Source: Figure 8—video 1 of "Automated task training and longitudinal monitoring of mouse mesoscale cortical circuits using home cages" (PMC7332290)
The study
The authors build a home cage in which group-housed mice head-fix themselves, train on a licking task for water, and have their cortex imaged automatically through a window over the intact skull.

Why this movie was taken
It shows one trained male (8423, tetO-GCaMP6s x CaMK-tTA) in correct Go trials (label GO=2), averaged over many trials. The mouse withholds licking for about 2 s, feels a 500 ms vibration from 0 s (red bar at top), waits a self-timed delay of about 0.9 s, then licks; water comes at about 2 s. Widefield view of dorsal cortex, both hemispheres; dark blue outside them is masked. Colour is dF/F of the calcium sensor GCaMP6s, corrected with blue reflectance (scale -6 to 12, warmer is higher; the first frame has a different palette from the last). Axes are pixels (64 x 64; window about 8.2 mm). Each image is the maximum over 100 ms; the clock runs from -2.5 to 2.5 s relative to the cue.

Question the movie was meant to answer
How does cortical calcium signal vary across space and time around the cue in correct Go trials?

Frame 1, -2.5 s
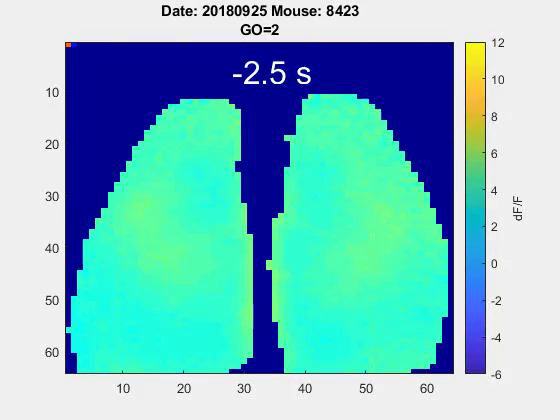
The movie films the excitatory neurons of the dorsal cortex, which carry GCaMP6s through the CaMK-tTA driver. When they fire, calcium enters and the sensor brightens, so each pixel pools cell bodies, dendrites and axons from many neurons, weighted toward the upper layers. GCaMP6s decays slowly, so activity will appear smoothed and will outlast the spiking. Assuming anterior is at the top, each hemisphere runs from frontal and motor cortex, through somatosensory cortex laterally, to retrosplenial cortex beside the midline and visual cortex behind. The task asks these areas to turn a vibration into a delayed lick: touch should engage somatosensory cortex, while motor areas must hold back and then release licking.

At 2.5 s before the cue, around or just before the required lick-free period, the cortex shows no strong focus. The signal is nearly uniform and roughly mirrored across hemispheres, about 1.3 to 2.3 dF/F over most of the window, with slightly higher patches in lateral, probably somatosensory, cortex and along the posterior midline edges. This symmetry fits ongoing activity coordinated between hemispheres, perhaps with residual movement or arousal; trial averaging would cancel activity not locked to the task. Only the scale bar is drawn in another palette here; the map itself appears to use the later one, so its level can be read with fair confidence.

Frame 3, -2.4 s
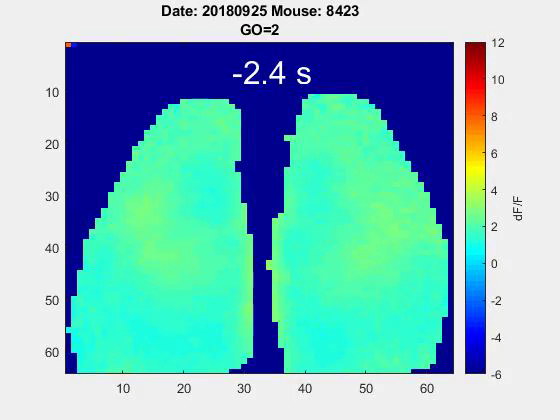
The cortex holds its resting state: over this 100 ms the excitatory populations show no new focus, and the faint pattern of the previous frame persists, with a rise of only about 0.1 dF/F on average. The level is roughly 1 to 3 dF/F across the window, highest over lateral, probably somatosensory, cortex in both hemispheres and lower in a medial patch, probably motor cortex, and over posterior, likely visual, areas. Taking the maximum over each 100 ms pushes these values up a little, so a positive level need not mean extra firing.

The persistence is expected, because GCaMP6s decays over several hundred milliseconds or more and would carry calcium from earlier firing across both frames. The lateral patches could therefore be the tail of touch or mouth and body movement before the mouse settled, or a steady bilateral background; whether they fade during the lick-free wait should help separate these.

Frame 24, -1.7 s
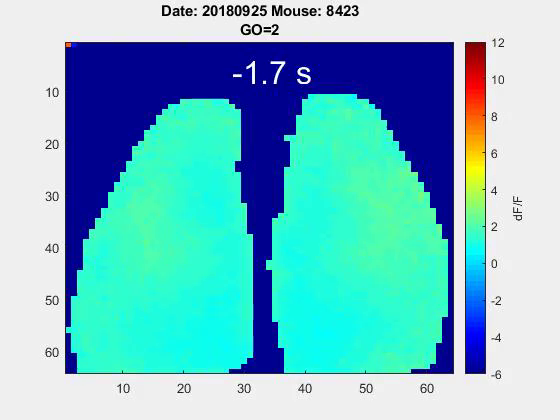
The cortex quietens as the mouse enters the lick-free wait. The raised posterior midline edges give way first: they begin to fall by about -2.2 s and lose most, from about 2.3 to 1.3 dF/F. The lateral, probably somatosensory, patches strengthen slightly until about -2.3 s, hold near 2.7 until -2 s, then fade to about 2.1 in both hemispheres by -1.7 s. The rest of the window falls more gently to roughly 1 to 2, leaving a flatter map with only a weak lateral bias.

This weakens the idea of a steady bilateral background. A simple tail of firing from before the movie also fits poorly over somatosensory cortex, because that should have declined from the start; neurons there probably kept firing until shortly before -2 s, then fired less while GCaMP6s calcium signals decayed. The timing matches the start of enforced withholding, so reduced licking, with less mouth and body feedback to sensory cortex, is a likely cause. Licking is not measured here, and falling arousal or incompletely corrected blood-volume changes could contribute, especially to the window-wide part and beside the large midline vessels. No focal suppression of motor cortex stands out.

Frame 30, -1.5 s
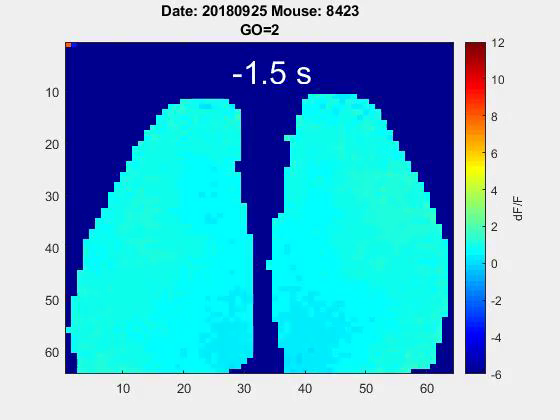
The whole dorsal cortex quietens further, and the fall is now shared across areas rather than concentrated in the lateral patches and midline edges. The signal drops at a steady pace, about 0.3 dF/F per 100 ms, from roughly 1-2 to 0.3-1.2 dF/F over about 0.2 s. Lateral, probably somatosensory, cortex loses slightly more, so its lead over the rest nearly disappears. Posterior medial cortex, probably retrosplenial and adjoining medial visual areas, reaches the lowest values in both hemispheres; it was already low, so this looks like part of the common decline, not selective suppression.

A fall this widespread suggests that a brain-wide influence has weakened, probably movement-linked drive or arousal as the mouse settles. In other mouse recordings, orofacial and body movements activate much of dorsal cortex (PMC11136495), so fewer licks could lower sensory feedback and global drive together. Residual blood-volume signal remains an alternative. The values stay near or above zero, an arbitrary baseline, so they do not show active inhibition.

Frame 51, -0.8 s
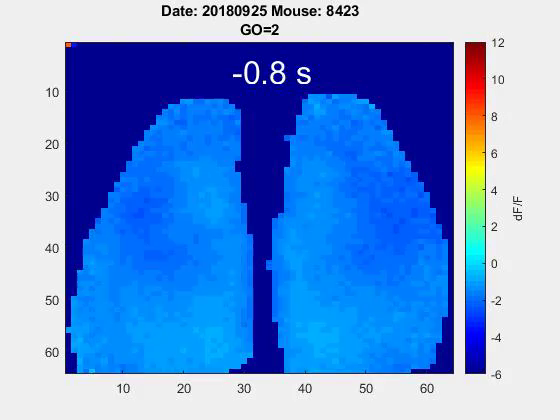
Dorsal cortex continues to quieten, and the decline becomes regionally selective as the mouse withholds. The signal falls steadily from about 0.3-1.2 to between -0.8 and -2.2 dF/F. By -1.3 s the map is almost flat; from -1.2 to -1.1 s lateral, probably somatosensory, cortex drops below the rest in both hemispheres and keeps deepening. Frontal cortex falls by an intermediate amount, to about -1.6, while the medial, probably motor, patch and posterior medial cortex fall less, so the opening map has roughly inverted.

The areas that started highest have lost most, almost in proportion to their starting level, which supports the idea that movement and touch feedback drove them and that this input has waned. The frontal fall could also reflect weaker licking-related motor activity. Slow GCaMP6s decay would stretch a quicker drop in firing into this smooth ramp. Negative values mean below the chosen baseline, so they do not by themselves show inhibition, though active suppression remains possible. Delayed blood-volume increase after the earlier lateral activity, if incompletely corrected, could also darken those same areas.

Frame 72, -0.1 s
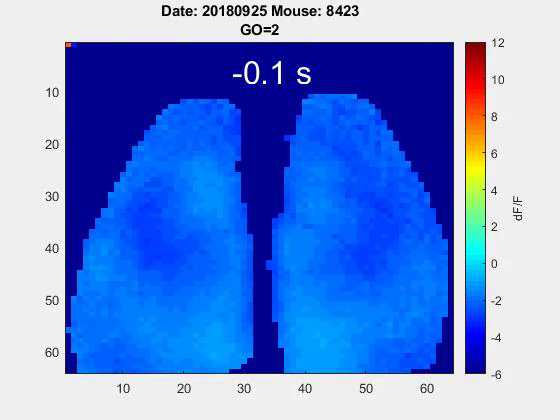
Dorsal cortex is settling into a low, quiet state just before the cue. The signal keeps falling but much more slowly than before, and it nearly levels off after about -0.5 s. Parts of lateral, probably somatosensory, cortex reach about -2.7 dF/F, while the medial, probably motor, patch and posterior medial cortex stay near -1 to -1.7. Such flattening is expected if firing dropped earlier and GCaMP6s calcium signals have now mostly decayed toward a new level set by sustained quiet waiting.

The low zone also becomes more compact, lying between the medial patch and the lateral margin in both hemispheres, which could mean limb and trunk as well as face areas are receiving little movement feedback; without a registered map, this is a guess. Frontal cortex stays low. The anterolateral margins regain about 0.2 dF/F after -0.4 s, too little to show that the mouse anticipates the vibration or prepares a lick. The medial patch stands out mainly because its neighbours fell further. Residual blood-volume signal could still contribute.

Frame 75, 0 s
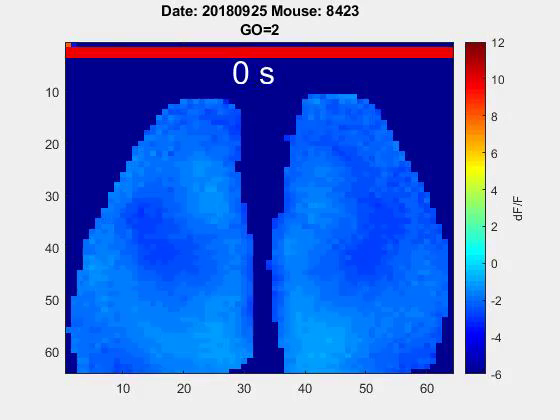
The vibration has begun, but dorsal cortex has not yet visibly responded. Excitatory populations keep their pre-cue pattern, with the low zone over lateral, probably somatosensory, cortex still near -2.6 dF/F in both hemispheres and the medial, probably motor, patch and posterior medial cortex still higher. Small differences along the frontal and lateral margins continue the slow drift seen before the cue or match the flicker between neighbouring frames.

This does not mean that touch has failed to reach cortex. In other rodent work, touch-evoked spikes arrive in somatosensory cortex within tens of milliseconds, whereas GCaMP6s fluorescence takes about 100 ms or more to build, so spiking may already have started unseen. It is also unclear how much of this 100 ms bin follows cue onset. The lack of change does give a stable, low starting level, against which a touch response should stand out, and still shows no clear sign that the mouse anticipated the cue.

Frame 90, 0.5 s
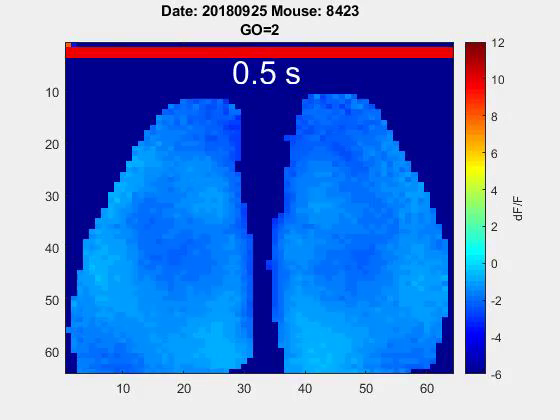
Somatosensory cortex responds late in the vibration, with a focal gain in both hemispheres. Through 0.3 s the excitatory populations largely keep their pre-cue map, apart from a rise of about 0.2-0.5 dF/F along the lateral margins. At 0.4 s a patch at the centre of the low zone starts to lift, and by 0.5 s it has climbed from about -2.3 to -1.7. The lateral margins gain less from 0.3 s and reach about -1, so the patch still looks low although it is rising fastest. Posterior medial cortex rises slightly; medial frontal cortex dips by about 0.2 at 0.4 s and stays near -2.2.

The patch lies about 2.6 mm from the midline, near published forelimb touch cortex at about 2.25 mm (PMC10097678), so vibration reaching the paws could drive it. Its delay is long: in that study, GCaMP6f responses to limb stimulation peaked about 250 ms after onset. Slower GCaMP6s, recruitment over the whole vibration, or a learned or postural reaction could explain this. It starts before the vibration should end, which argues against an offset response. In this mouse, early-lick Go trials show the same focus and the two No-Go trial types do not, so touch alone explains it only if the vibrations differ. Frontal cortex shows no clear motor commitment to the lick.

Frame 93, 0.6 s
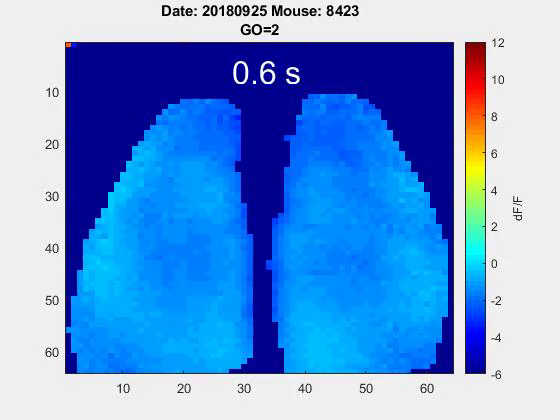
The focal somatosensory rise continues as the vibration ends and the mouse enters the self-timed delay. The patch within the low zone gains about 0.4 dF/F in this 100 ms, to near -1.3 in both hemispheres. The lateral margins gain a little less but remain higher, rising from about -1 to -0.6 or -0.9, and the raised strip reaches further forward along the anterolateral edge, probably over face and mouth sensory cortex. The low zone is therefore filling in faster than its surroundings, while medial frontal cortex stays near -2.

The rise carries on smoothly from 0.4 s, with no jump at the end of the vibration. One 100 ms bin is too short for GCaMP6s to rule out an offset response, and slow indicator build-up could still carry touch-driven firing. A weak lateral-margin rise also occurs in this mouse's No-Go trials without licking, so it need not reflect lick preparation; the stronger central focus occurs only with the Go cue. Small limb or orofacial movements could contribute to either, because movement is not measured. Low medial frontal signal still gives no clear sign of motor release.

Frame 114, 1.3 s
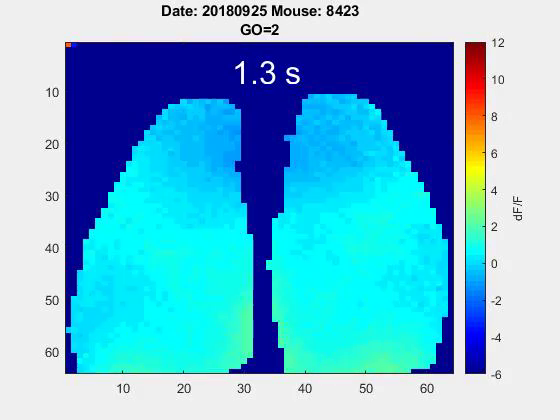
Dorsal cortex switches from regional, stepwise recovery to a rapid, widespread rise late in the self-timed delay, probably around lick onset. The somatosensory gain stops first: the low zone and lateral margins plateau from about 0.8 to 1.1 s, near -1 and -0.2 dF/F. Posterior cortex instead climbs throughout, and the posterior midline edges surge from about -0.9 at 0.9 s to 1.2 at 1.2 s. By then the low zone has largely filled. At 1.3 s most of the window is near 0.5 to 1, and the posterior midline edges and posterior rim, probably retrosplenial and visual cortex, reach about 1.3 to 1.8 in both hemispheres. The lateral margins lose their lead.

The plateau separates the response during the vibration from this second phase, which comes too late for a simple touch response and precedes water; licking, its preparation or linked arousal fits better. In this mouse's correct No-Go trials, without licks, no comparable rise occurs by this time. The return of bright posterior midline edges, seen before the mouse settled, supports a movement-related state, although nearby large veins could contribute blood or motion signals. Medial frontal cortex also rises, but still lags near -0.6, so no focal frontal motor command is visible.

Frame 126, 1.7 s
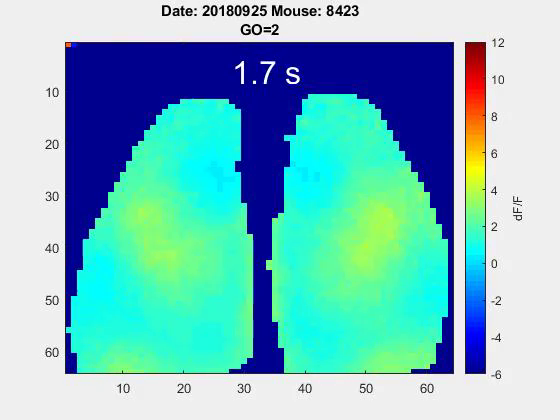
Dorsal cortex now shifts from a broad rise to a focused somatosensory activation, probably as the mouse licks before water arrives. A focus emerges by 1.4 s in lateral, probably somatosensory, cortex and climbs steadily from about 0.8 to 3-3.6 dF/F in both hemispheres, overtaking the posterior midline edges and rim, which reach only about 2 to 2.5; posterior medial cortex stays near 1.4. It runs obliquely from anterolateral toward posteromedial cortex. Its peak, about 2.5 mm from the midline, fits forelimb better than tongue-jaw sensory cortex, and its posteromedial arm fits hindlimb cortex (published positions: PMC10097678, PMC6859494), but no map is registered. It largely overlaps the zone that was lowest before the cue, supporting the idea that withholding had reduced movement-linked input there.

Touch and movement feedback from the forelimbs, tongue and jaw, together with internal motor signals, could drive this firing. In this mouse's correct No-Go trials, without licks, the same zone is still low at this time, so the focus goes with responding, not with elapsed time. Variable lick times across trials and slow GCaMP6s would blend separate responses into a ramp. Frontal cortex also rises, from about -0.5 to 1.2-1.7, but diffusely; a medial patch, probably motor, lags near 0.6-0.8. Motor commands may therefore be active, but no focal frontal lead is visible.

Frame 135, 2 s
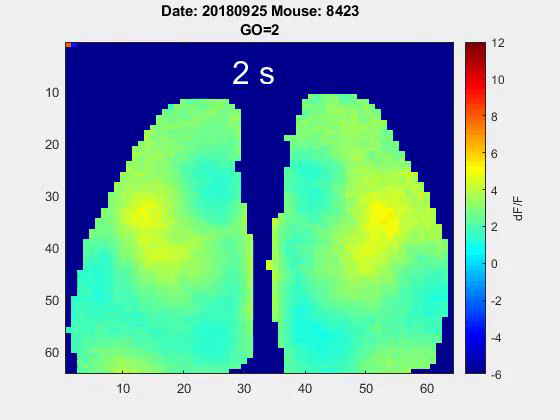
The licking-related state now recruits frontal as well as somatosensory cortex as the mouse nears water delivery. The lateral, probably somatosensory, focus climbs steadily from 3-4 to about 5 dF/F in both hemispheres. Its anterolateral part, probably mouth or forelimb cortex, becomes the peak. Frontal cortex rises at least as much, from about 1.5 to 3-3.5, and joins the focus along the anterolateral edge. Posterior medial cortex stays near 1.5-2, so a uniform increase in arousal cannot explain this pattern.

Repeated licking probably drives both regions: tongue, jaw and forelimb feedback excites sensory cortex, while frontal motor neurons issue or sustain licks. In other mouse work, anterolateral motor cortex is needed for directed licking, but GCaMP6s and trial averaging hide which area fires first here. The smooth rise began before water, so reward consumption cannot have started it. The medial, probably motor, patch reaches only about 1.5, suggesting weaker engagement in this movement.

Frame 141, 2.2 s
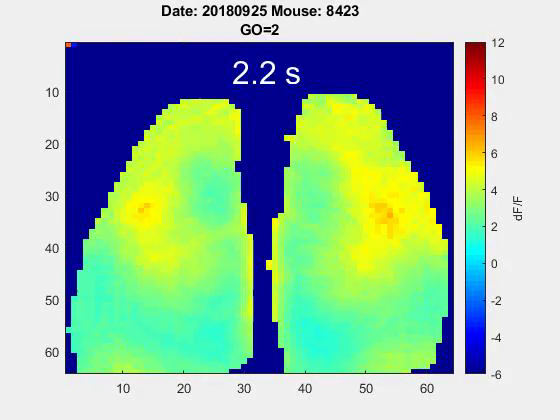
The mouse is probably moving from licking in anticipation to drinking, and frontal and somatosensory cortex become more active together. Frontal excitatory populations gain most, from about 3 to 4.2-4.6 dF/F, while the anterolateral part of the somatosensory focus climbs from 5 to about 5.5-6 at its peak. Its posteromedial arm gains less, so activity concentrates toward probable mouth or forelimb cortex. Posterior medial cortex stays near 1.7-1.9 and the posterior rim near 3, again arguing against arousal alone.

Water arriving around 2 s could add tongue and mouth feedback and invigorate licking, but the rise continues the earlier climb without a clear step. GCaMP6s build-up from earlier licks could account for part of it, so a distinct reward response cannot be separated. Water is not required for strong frontal activity: in this mouse's early-lick Go trials, which earn none, frontal cortex is near 4.7 at this time. The medial, probably motor, patch also rises, to about 2.5-2.8, but remains a relative low. The focus is broader in one hemisphere, perhaps from asymmetric contact or posture, or uneven optical access through the skull.

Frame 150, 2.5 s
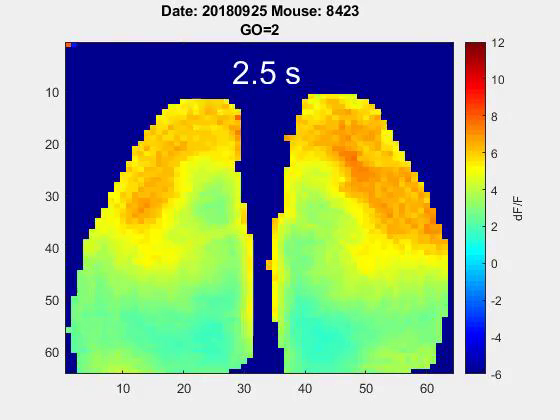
Frontal and mouth- or forelimb-related cortex now form one active band in each hemisphere, probably because the mouse is licking and drinking. Frontal excitatory populations rise from about 4.2-4.6 to 6-6.6 dF/F and connect with the anterolateral somatosensory focus, which climbs more slowly, from about 5.3 to 6.3 on average. In one hemisphere the peak, about 7.2, has moved forward into frontolateral cortex; in the other it stays in the somatosensory focus, near 6.8. The posteromedial arm stays near 5, so recruitment has shifted toward probable orofacial motor and sensorimotor areas. Posterior cortex gains only a few tenths, and the medial, probably motor, patch reaches about 3.5-4 but remains a relative low.

Repeated tongue and jaw commands, their sensory feedback and contact with water could sustain this coupled activity, while GCaMP6s adds calcium from successive licks. The frontal rise keeps its pace without a clear step, so a separate reward signal still cannot be isolated, and the movie ends before any peak. A similar, weaker band forms in this mouse's unrewarded early-lick Go trials, so drinking is not needed for it. Across these correct trials, quiet withholding gives way to a modest somatosensory response late in the vibration, then a far larger rise that fits licking and drinking.

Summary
In dorsal cortex, excitatory neurons report firing through GCaMP6s, which smooths and outlasts spikes. At the start (-2.5 s), activity is slightly raised over lateral, probably somatosensory, cortex. As the mouse withholds licking, activity falls across the cortex (about -2 to -0.7 s), then flattens. The lateral areas fall furthest, to about -2.7 dF/F, probably because movement-linked input wanes. The vibration at 0 s brings little change at first. From 0.4 to 0.7 s a patch of somatosensory cortex in each hemisphere, near forelimb cortex, rises faster than its surroundings by about 0.6 dF/F, then plateaus until about 1.1 s while posterior cortex keeps climbing.

At 1.2-1.3 s most areas rise quickly, posterior cortex leading. A bilateral somatosensory focus then grows to 3-3.6 dF/F by 1.7 s, before water. Frontal cortex joins by 2 s. By 2.5 s frontal and probable mouth or forelimb cortex form one band at 6-7 dF/F, while posterior medial cortex stays near 2. Licking commands, feedback and drinking probably sustain this band; licking itself is not shown.

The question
Cortical calcium falls before the cue, shows a modest focal somatosensory rise late in the vibration, then rises strongly and regionally toward licking and water. The -1.5 s frame shows the widespread decline, 0.5 s the low zone lifting from its centre, 1.7 s the somatosensory focus before water, and 2.5 s the frontal-anterolateral band. Both hemispheres share this sequence.

The movie answers the descriptive question clearly for this mouse. Its other trial types help with causes: all share the pre-cue fall, so it does not mark a correct trial. Without licks (correct No-Go) the cortex stays low until about 1.7 s and recovers only partly, so the strong late rise goes with licking. Early-lick Go trials build a similar, weaker band without water. Averaging over variable lick times, 100 ms maxima and slow GCaMP6s still blur onsets; lick preparation, licking and reward cannot be fully separated. Area names are inferred, and the response has not peaked by the end.

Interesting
1. Somatosensory territory that is lowest before the cue largely overlaps the 1.7 s focus (about two thirds). Withholding may remove the same movement feedback that licking restores. The overlap is clear; the cause is moderately likely, and is supported because this zone stays low in trials without licks. Filming face and limbs, regressing out movement and comparing quiet periods outside the task would test it, with stronger blood-volume correction as a control.

2. The focal somatosensory rise at 0.4-0.7 s appears in both Go trial types and in neither No-Go type, even when the mouse later licks in error. The two vibrations may drive touch cortex differently, or learning may favour the Go cue. I am confident of the difference in these averages, unsure why. Swapping the meaning of the vibrations, and passive vibration before and after training, would separate these.

3. The somatosensory focus emerges before strong frontal recruitment, then activity shifts anterolaterally; early-lick Go trials repeat this order. In No-Go false alarms the somatosensory focus is as strong but frontal cortex reaches only about half the correct-Go level by 2.5 s, so the frontal band is not a simple result of licking. Go-cue context, lick vigour, lick timing or expected reward might set it. The sequence is fairly clear; a causal order is doubtful. Aligning single trials to first lick and limb movement, then briefly silencing each area, would test it.

